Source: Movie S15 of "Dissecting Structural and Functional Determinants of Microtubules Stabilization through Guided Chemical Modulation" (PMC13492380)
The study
The authors made paclitaxel analogues modified at position C7 and tested how microtubules stabilised by different agents differ in structure and in their interaction with motor proteins and Tau.

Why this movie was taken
It belongs to a cell-free single-molecule kinesin assay. Microtubules assembled from porcine brain tubulin (2% biotin-labelled) are fixed to a coverslip in a flow chamber; they carry no fluorescent label and are imaged by interference reflection microscopy (the dark lines). Human kinesin-1, constitutively active Kif5B (residues 1-905) fused to EGFP, is added at 1.08 nM with ATP and imaged by TIRF microscopy (green). Single panel, room temperature. The clock runs from 0 to 59 s; scale bar 5 µm. The assay compares microtubules stabilised with GMPCPP, paclitaxel, compound 1a or compound 1b. The file order suggests 1b, but no label in the frames confirms this. The microtubule image may be a single still taken before the kinesin video.

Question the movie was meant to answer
How do single kinesin-1 motors behave on microtubules stabilised this way: do they land, move or detach, how fast and for how long?

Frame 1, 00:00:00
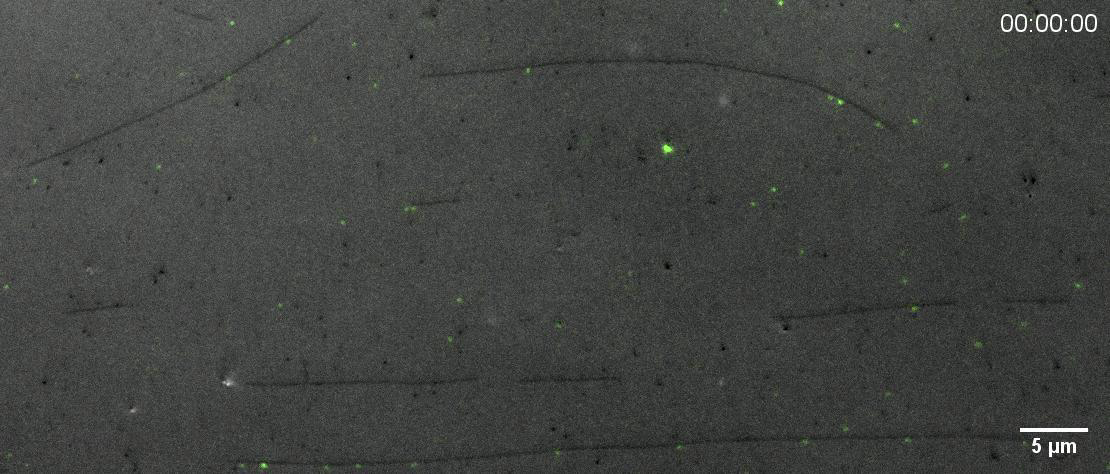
This is a stripped-down transport system: stabilised brain microtubules held on glass as tracks, ATP as fuel, and about 1 nM kinesin-1. Kif5B cut at residue 905 lacks the end of the tail that helps fold the full-length motor into its inhibited state, so it needs no cargo to switch it on. In other work, kinesin-1 dimers walk hand over hand toward the plus end, taking one 8 nm step per ATP, typically for about a micrometre before detaching. Taxanes bind β-tubulin inside the microtubule lumen, whereas kinesin grips the outer surface, so a C7 change would most likely affect the motor indirectly, through lattice conformation. The assay tests this through landing, speed and run length.

At time zero the tracks range from a few micrometres to tens of micrometres long, and kinesin-EGFP occupies them sparsely. Several separate spots lie along the longest microtubule, and three sit near one end of the curved one. This spacing should let individual motors be followed. Other motors lie on bare glass, probably stuck nonspecifically, and one far brighter spot away from any track is probably an aggregate. A still cannot separate walking from stalled motors, and nothing marks the plus ends; directed movement would reveal both.

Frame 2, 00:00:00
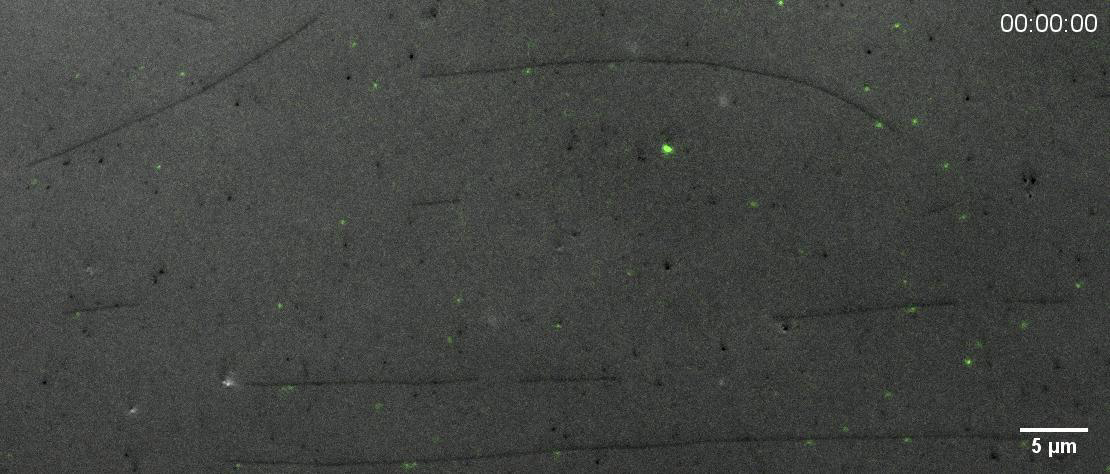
Kinesin-1 is already exchanging between solution and the microtubules, within less than a second of clock time. The two neighbouring motors on the curved microtubule are gone, while the one nearer its end stays. Motors have also vanished from the diagonal microtubule, a short one and parts of the longest, and new ones sit on the longest and on another track. The lost pair probably detached, although EGFP bleaching or blinking would look the same. Walking to the remaining motor's position would mean covering almost 3 µm, too far at the roughly 0.5–1 µm per second typical of kinesin-1.

One motor on the longest microtubule lies about 0.3 µm from an earlier position, which could be walking or replacement by another motor. Several off-track spots, including the probable aggregate, have not moved, supporting nonspecific sticking, but others came and went, so some glass contacts are brief. Direction and run length remain unresolved.

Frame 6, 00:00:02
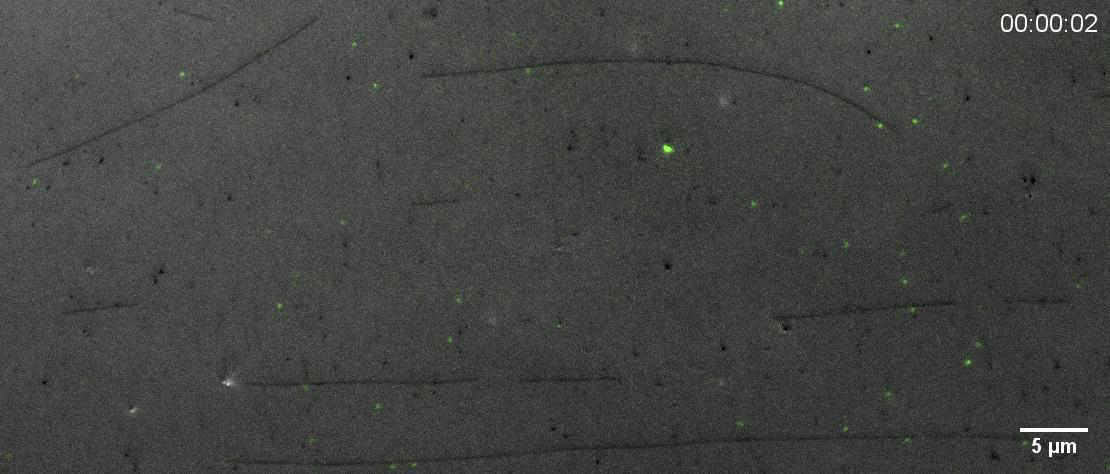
Kinesin-1 is now visibly walking. One motor moves about 1.3 µm along the medium-length microtubule that starts beside a bright particle, advancing away from it in small, same-direction steps. At roughly 0.7 µm per second, and with little change in signal, it fits an ATP-driven run far better than replacement by new motors. If Kif5B is heading for the plus end, as in other work, that end lies away from the particle.

On the longest microtubule, one member of a close pair shifts about 1 µm while its neighbour stays put, so walking and stalled motors probably share a track. A third motor on the curved microtubule creeps about 0.4 µm and disappears within about a second, by detachment or bleaching. Another appears there only briefly, probably a failed landing. Other motors on tracks do not move at all, perhaps because they are inactive or stuck to the glass beside the microtubule. Run length remains open, since the clearest walker is still bound.

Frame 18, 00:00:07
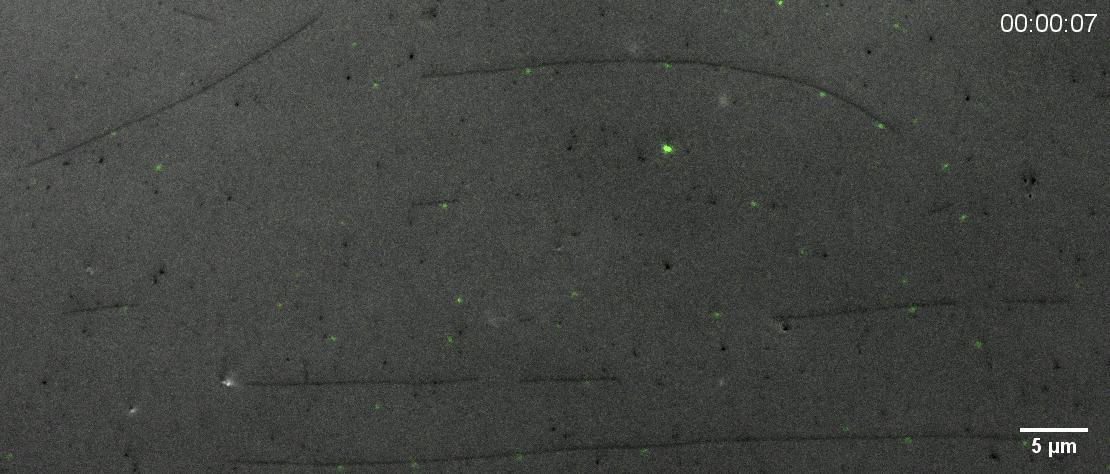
Kinesin-1 keeps landing on the tracks, and motors sharing a track walk the same way, as a single microtubule polarity requires. On the curved microtubule, two motors that bound around 5 s advance toward the end holding the long-lived static motor: one covers about 0.8 µm in just over a second and disappears, the other about 1.7 µm in just over two seconds. A third starts walking the same way nearer that end. That end is therefore probably the plus end, and the static motor may have stalled near it or stuck to the glass. Two newcomers on the longest microtubule also share a direction, at a similar 0.6–0.7 µm per second.

Beside the bright particle, the earlier walker can be followed without a break until about 6 s and is gone by the next frame. Its run was close to 4 µm in about 6 s, several times the typical micrometre. Detachment and bleaching remain inseparable: one motor on bare glass dims while staying put, which suggests bleaching. Other static motors on tracks persist throughout, so the tracks carry mobile and immobile motors together.

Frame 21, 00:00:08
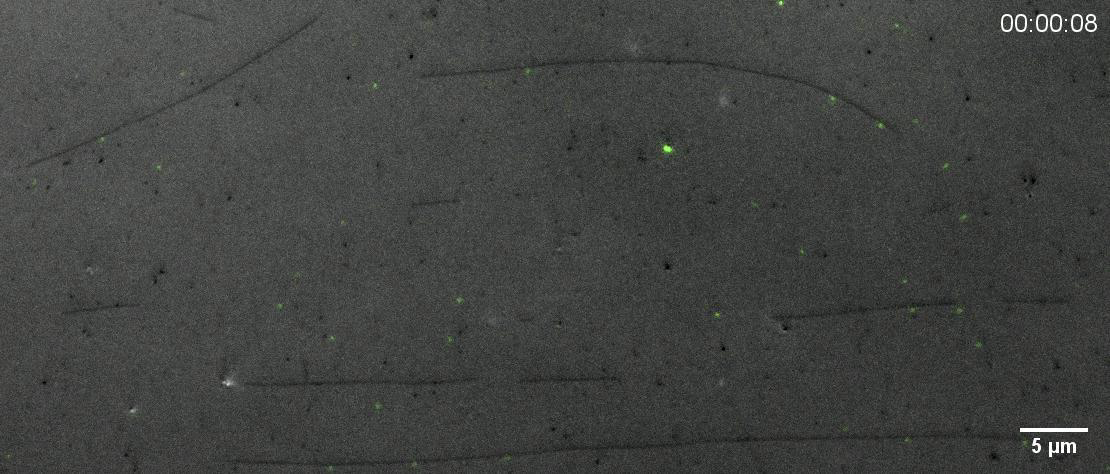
Kinesin-1 now walks on three tracks at once at nearly the same speed. On the curved microtubule, the longest one and the diagonal one, motors advance about 0.7–0.9 µm in just over a second, close to the earlier 0.7 µm per second, as expected if ample ATP lets each motor cycle at its own limit. Two walkers on the longest microtubule, some 13 µm apart, keep the same direction, while a static motor between them holds its place. The diagonal track's walker heads for its nearer end, probably that track's plus end.

A second walker on the curved microtubule covers about 0.5 µm toward the presumed plus end, then vanishes mid-track. Running out of track did not end that run, so it detached or its EGFP bleached. The leading walker there is still about 4 µm short of the static motor near the end. The short microtubule also loses its motor, and a new one appears beside the end of another track, on the lattice or the adjacent glass.

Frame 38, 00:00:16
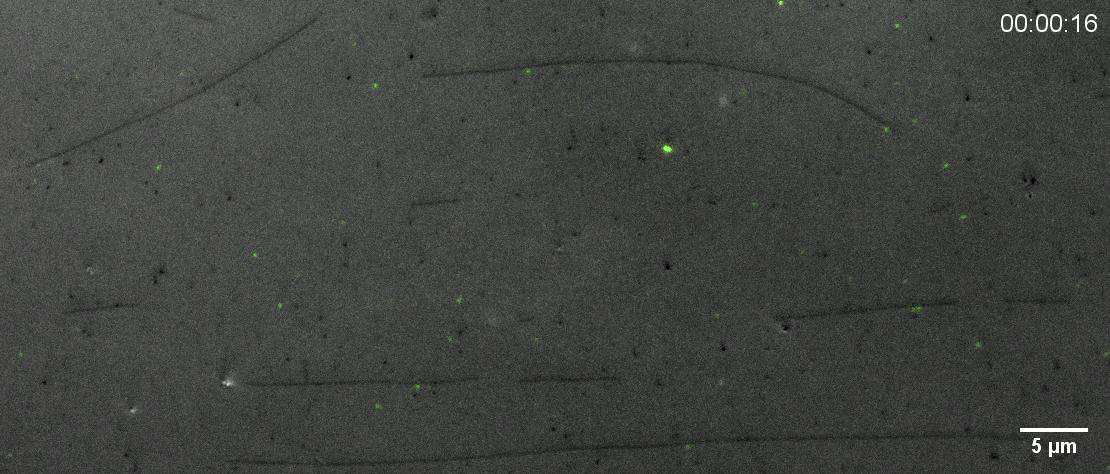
Kinesin-1 shows one of its longest runs yet. One of the two walkers on the longest microtubule continues in even steps at about 0.6 µm per second with no obvious pause until 14 s, completing roughly 4.5 µm in 7 s, then vanishes with more than 15 µm of track left. Leading walkers on the diagonal and curved microtubules also disappear mid-track, the latter more than 4 µm short of the end. None ran out of lattice, so each detached or bleached.

Near 14 s a new motor binds the track beside the bright particle and walks about 1.5 µm away from it at 0.7 µm per second, strengthening that polarity. Another lands on the medium-length microtubule nearest the curved track's end and walks about 1.5 µm toward the static motor at mid-track there, almost reaching it by 16 s.

At the curved track's presumed plus end, a second motor emerges from the long-lived one's position at about 13 s, pulls roughly 0.7 µm ahead and is lost within about a second. From 15 s the remaining signal shifts about 0.5 µm toward the tip in one continuous trace, so the formerly static motor has probably begun to creep rather than left, although an exchange while the two overlapped is possible.

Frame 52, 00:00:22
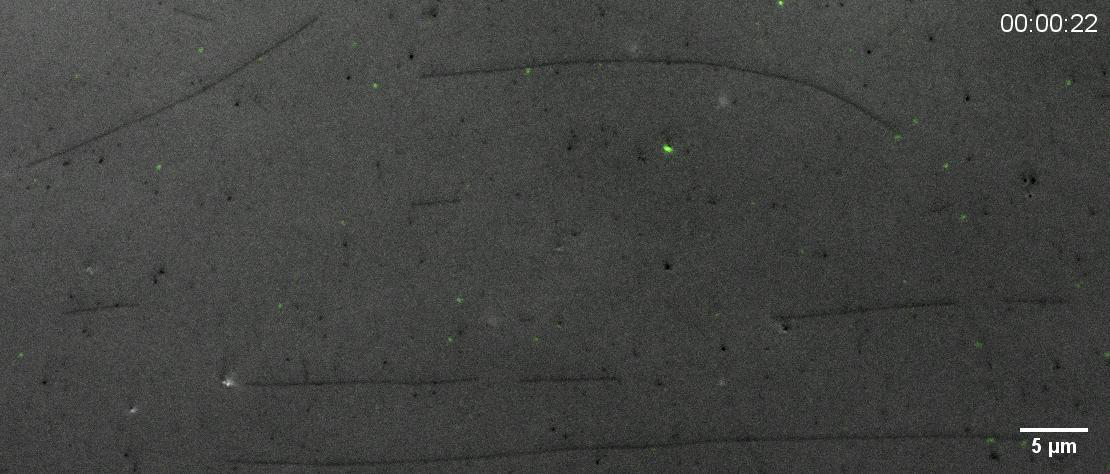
Kinesin-1 now shows what happens at the end of a track. The motor near the curved microtubule's presumed plus end creeps on to the tip by roughly 19 s, at about 0.25 µm per second, slower than the usual 0.7, then stays there through 22 s. It was therefore mobile, not stuck. In other work, motors gather at presumed plus ends when they run that far (PMC9365671), which fits, though attachment to nearby glass remains possible.

On the medium-length microtubule nearest that end, the approaching walker reaches the static motor, so their overlapping signals brighten. It holds there for about a second, then emerges on the far side around 18 s, still heading the same way. Both signals have largely gone by 19 s, through detachment or bleaching. A stationary motor thus seems to have delayed traffic without stopping it.

On the diagonal microtubule, a motor seen from 18 s walks about 2.5 µm in four seconds, near the standard speed. A second advances a short way in the same direction, reaches the end around 20 s and is gone by 21 s. Running off the lattice is a likely cause, strengthening that end as plus. Two new motors occupy the longest microtubule by 22 s, so landing continues.

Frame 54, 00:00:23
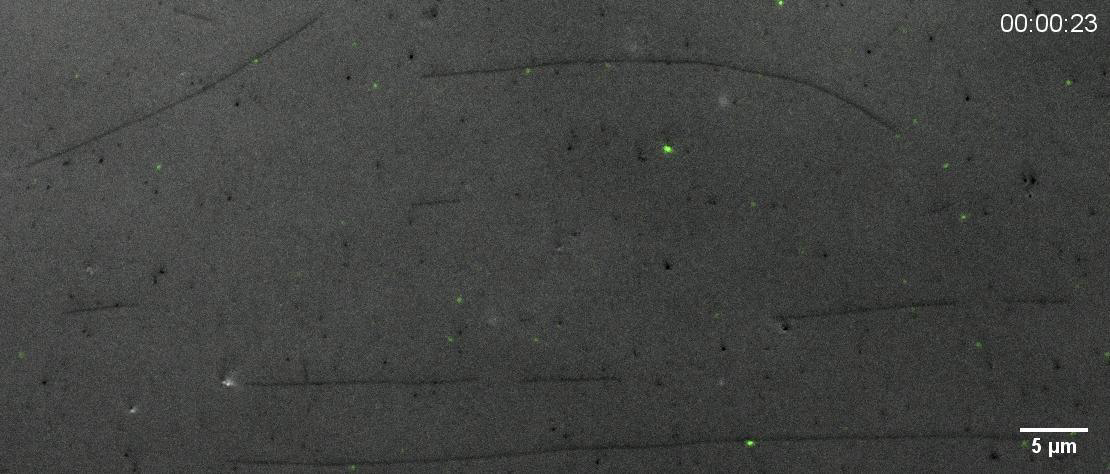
Kinesin-1 delivers an unusually bright particle to the longest microtubule. It appears about mid-track in under half a second with roughly four times the signal of a single walker, so it is probably several Kif5B–EGFP dimers clustered together. Over the next fraction of a second it shifts less than about 0.2 µm, too little to tell stepping from position error. If it does walk, several motors sharing the track could prolong the run.

On the diagonal microtubule, the existing walker advances about 0.4 µm in roughly 0.8 s, still near the usual speed. Near one end of the longest track, a motor advances a similar distance and then disappears. A new motor lands on the curved microtubule.

The motor at the curved microtubule's tip dims to about half by 23 s but is still there after 3–4 s, so end release has not happened. A motor on bare glass also dims and recovers in place over this interval, so blinking or bleaching of one of the EGFPs in the dimer could explain the weaker signal.

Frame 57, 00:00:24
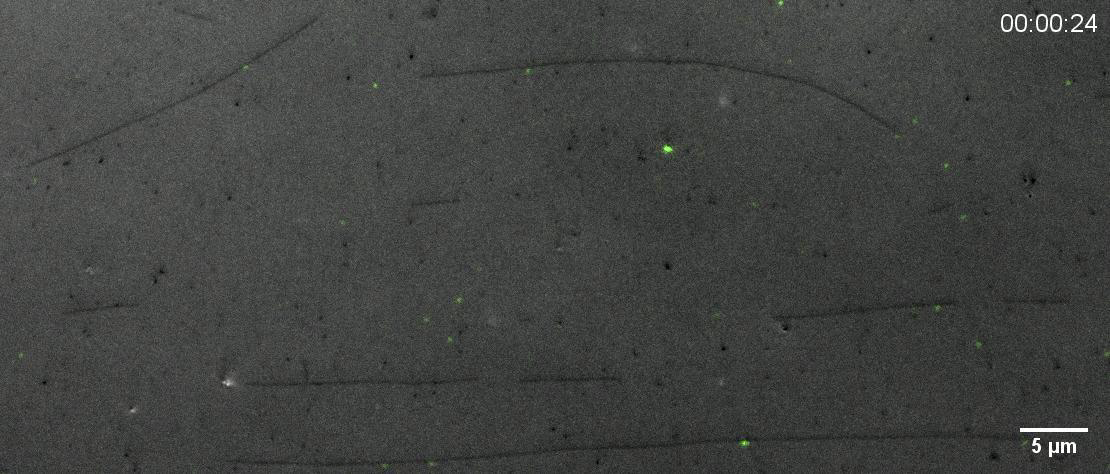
The bright kinesin cluster on the longest microtubule now appears to be walking. It advances about 0.4 µm in roughly 1.2 s, in small same-direction shifts, so this is more than position error. Its roughly 0.3 µm per second is about half the single-motor speed. Several linked Kif5B dimers stepping out of phase could hold one another back, or some could be inactive or touching the glass. The diagonal track's single walker covers about 0.9 µm meanwhile, still near 0.7 µm per second, so ATP supply is unlikely to be what slows the cluster.

At the curved microtubule's tip, the motor stays in place through 24 s while its signal fluctuates about twofold, so it is dwelling there, and brightness changes on this scale do not mean release. On that track one motor advances about 0.3 µm and disappears, while another stays put throughout. New spots on the longest and another medium-length microtubule show that landing continues.

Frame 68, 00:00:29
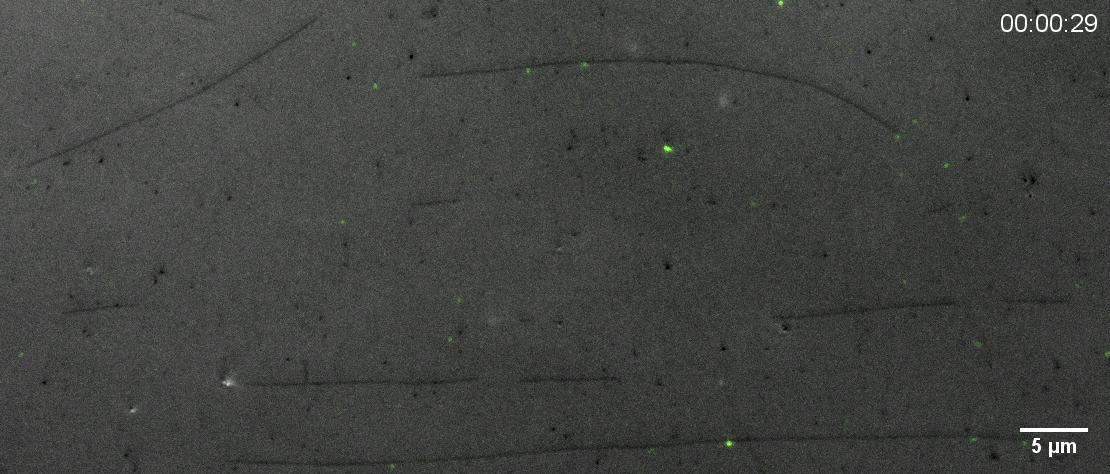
The bright kinesin cluster on the longest microtubule walks, then nearly stops. It covers about 1.1 µm by 27 s, at roughly 0.4 µm per second, then shifts no more than about 0.1 µm through 29 s. It heads the same way as a single motor on that track, which covers about 3 µm over the interval at its usual pace, roughly 0.6 µm per second. This confirms that the cluster moved by directed stepping, and shows that ATP is not limiting. Probably an inactive dimer, a contact with the glass or a lattice obstacle now holds it. In other work, cargos driven by several kinesins tended to pause at microtubule defects, whereas single motors tended to fall off there (PMC5347089).

A new motor near one end of this track advances about 0.7 µm in the same direction. The diagonal walker followed since 18 s disappears by 26 s, ending a run of more than 4 µm in 7 s. A motor on another medium-length microtubule is lost after a short advance.

The curved microtubule's tip stays occupied throughout, favouring a prolonged dwell or glass attachment over prompt release, though replacement remains possible. Two spots on that track, at 27 and 29 s, lie too far apart to be one walker.

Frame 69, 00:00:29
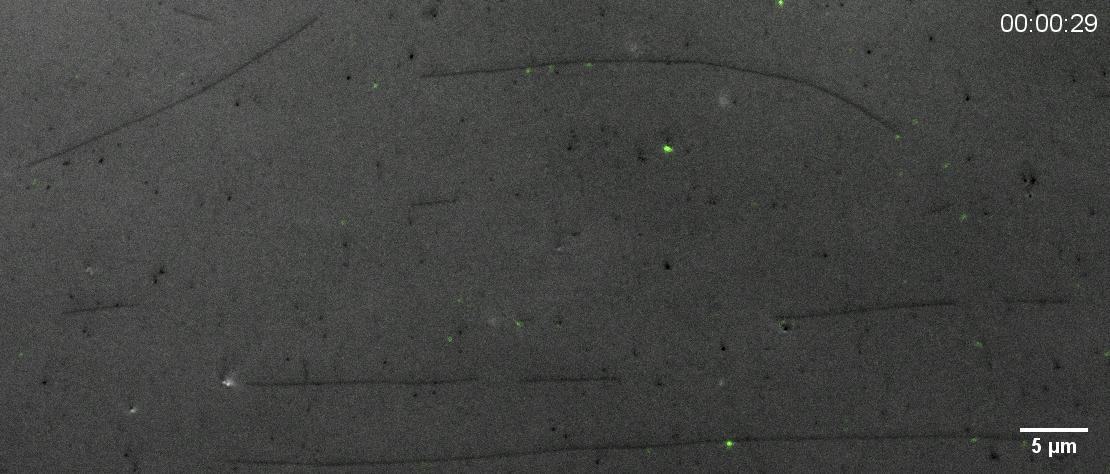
Kinesin-1 keeps exchanging on the curved microtubule, where one stretch now carries three motors behaving differently. The leading motor advances about 0.3 µm toward the presumed plus end in under a second, in the direction of earlier walkers, although such a short shift needs later frames to confirm it. The trailing motor holds its place, and a new one appears between them, about 1.7 µm ahead of the static motor. That gap is too large for a walker to have crossed in this time, so the newcomer probably bound from solution.

On the longest microtubule, the bright cluster remains essentially stopped but attached, so its near-halt continues. The single motor that had just walked 3 µm is gone with roughly 12 µm of lattice still ahead, so it detached or its EGFP bleached or blinked. The newer motor at the other end of this track is still bound and edging the same way. The curved track's tip stays occupied. Spots also appear and vanish on bare glass, so brief binding is not exclusive to microtubules.

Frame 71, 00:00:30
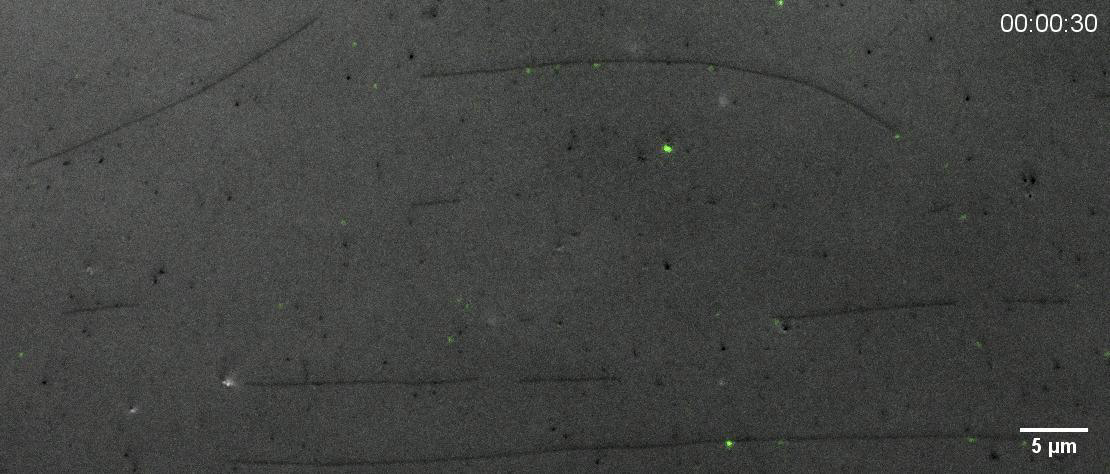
Kinesin-1 now walks at three places along the curved microtubule, all toward the presumed plus end. The leading motor advances another 0.6 µm or so in just under a second, about 0.7 µm per second, so its short shift in the last note was real stepping. The newcomer behind it moves about 0.4 µm the same way while dimming, and the gap between them stays near 3 µm, as expected for two motors stepping independently at similar rates. A third motor appears some 8–9 µm ahead of the leader, too far to have walked from there, so it bound from solution. It then shifts about 0.4 µm in the same direction. The static motor behind all three has not moved, so this lattice supports normal stepping and the fault probably lies in that motor or its contact with the glass.

On the longest microtubule, the cluster remains halted. A faint new motor lands about 4 µm away, but its small shift is too little to call walking. The curved track's tip remains occupied.

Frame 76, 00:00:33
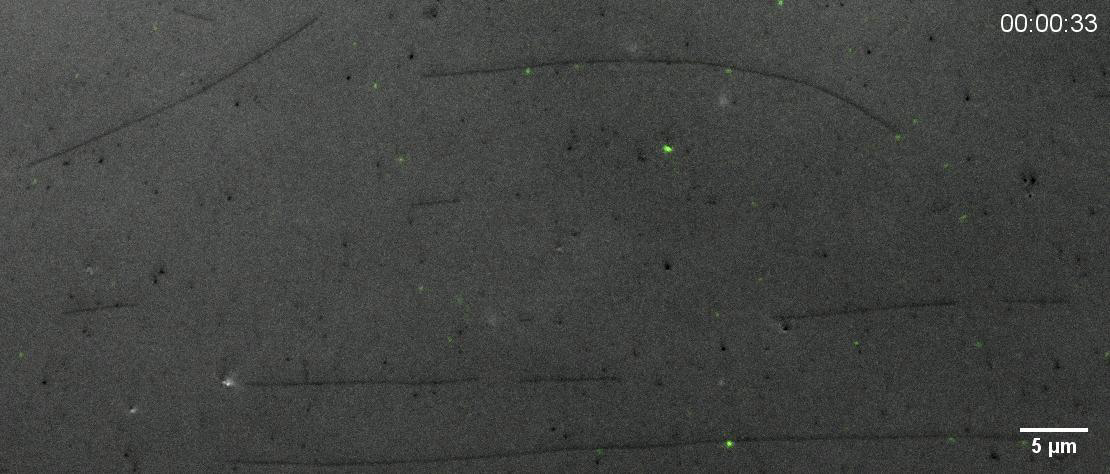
Kinesin-1 continues to walk with the same polarity on the curved microtubule. The motor farthest along advances about 1.2 µm in small, regular shifts over roughly 2 s, at about 0.6 µm per second, confirming that its earlier short shift was stepping. Of the two walkers behind it, the leader vanishes mid-track within half a second, so it detached or its EGFP bleached or blinked. The trailing one fades, but faint signals reappear at about 31 and 33 s where a motor walking on at the same pace should be, so it probably flickered rather than detached. The static motor behind them and the tip signal hold their places. Another motor stays stuck to bare glass beyond the tip, showing that glass attachment could also explain the tip signal.

On the longest microtubule, the motor that landed near one end at about 28 s is still walking: it covers another 1.1 µm toward the halted cluster at about 0.5 µm per second. The faint motor that landed closer also seems to advance that way, then disappears before reaching the cluster, so nothing here tests whether the cluster blocks traffic. The cluster stays bound and stationary, despite stepping elsewhere on its track, which points to a local obstruction or a glass contact rather than lack of ATP.

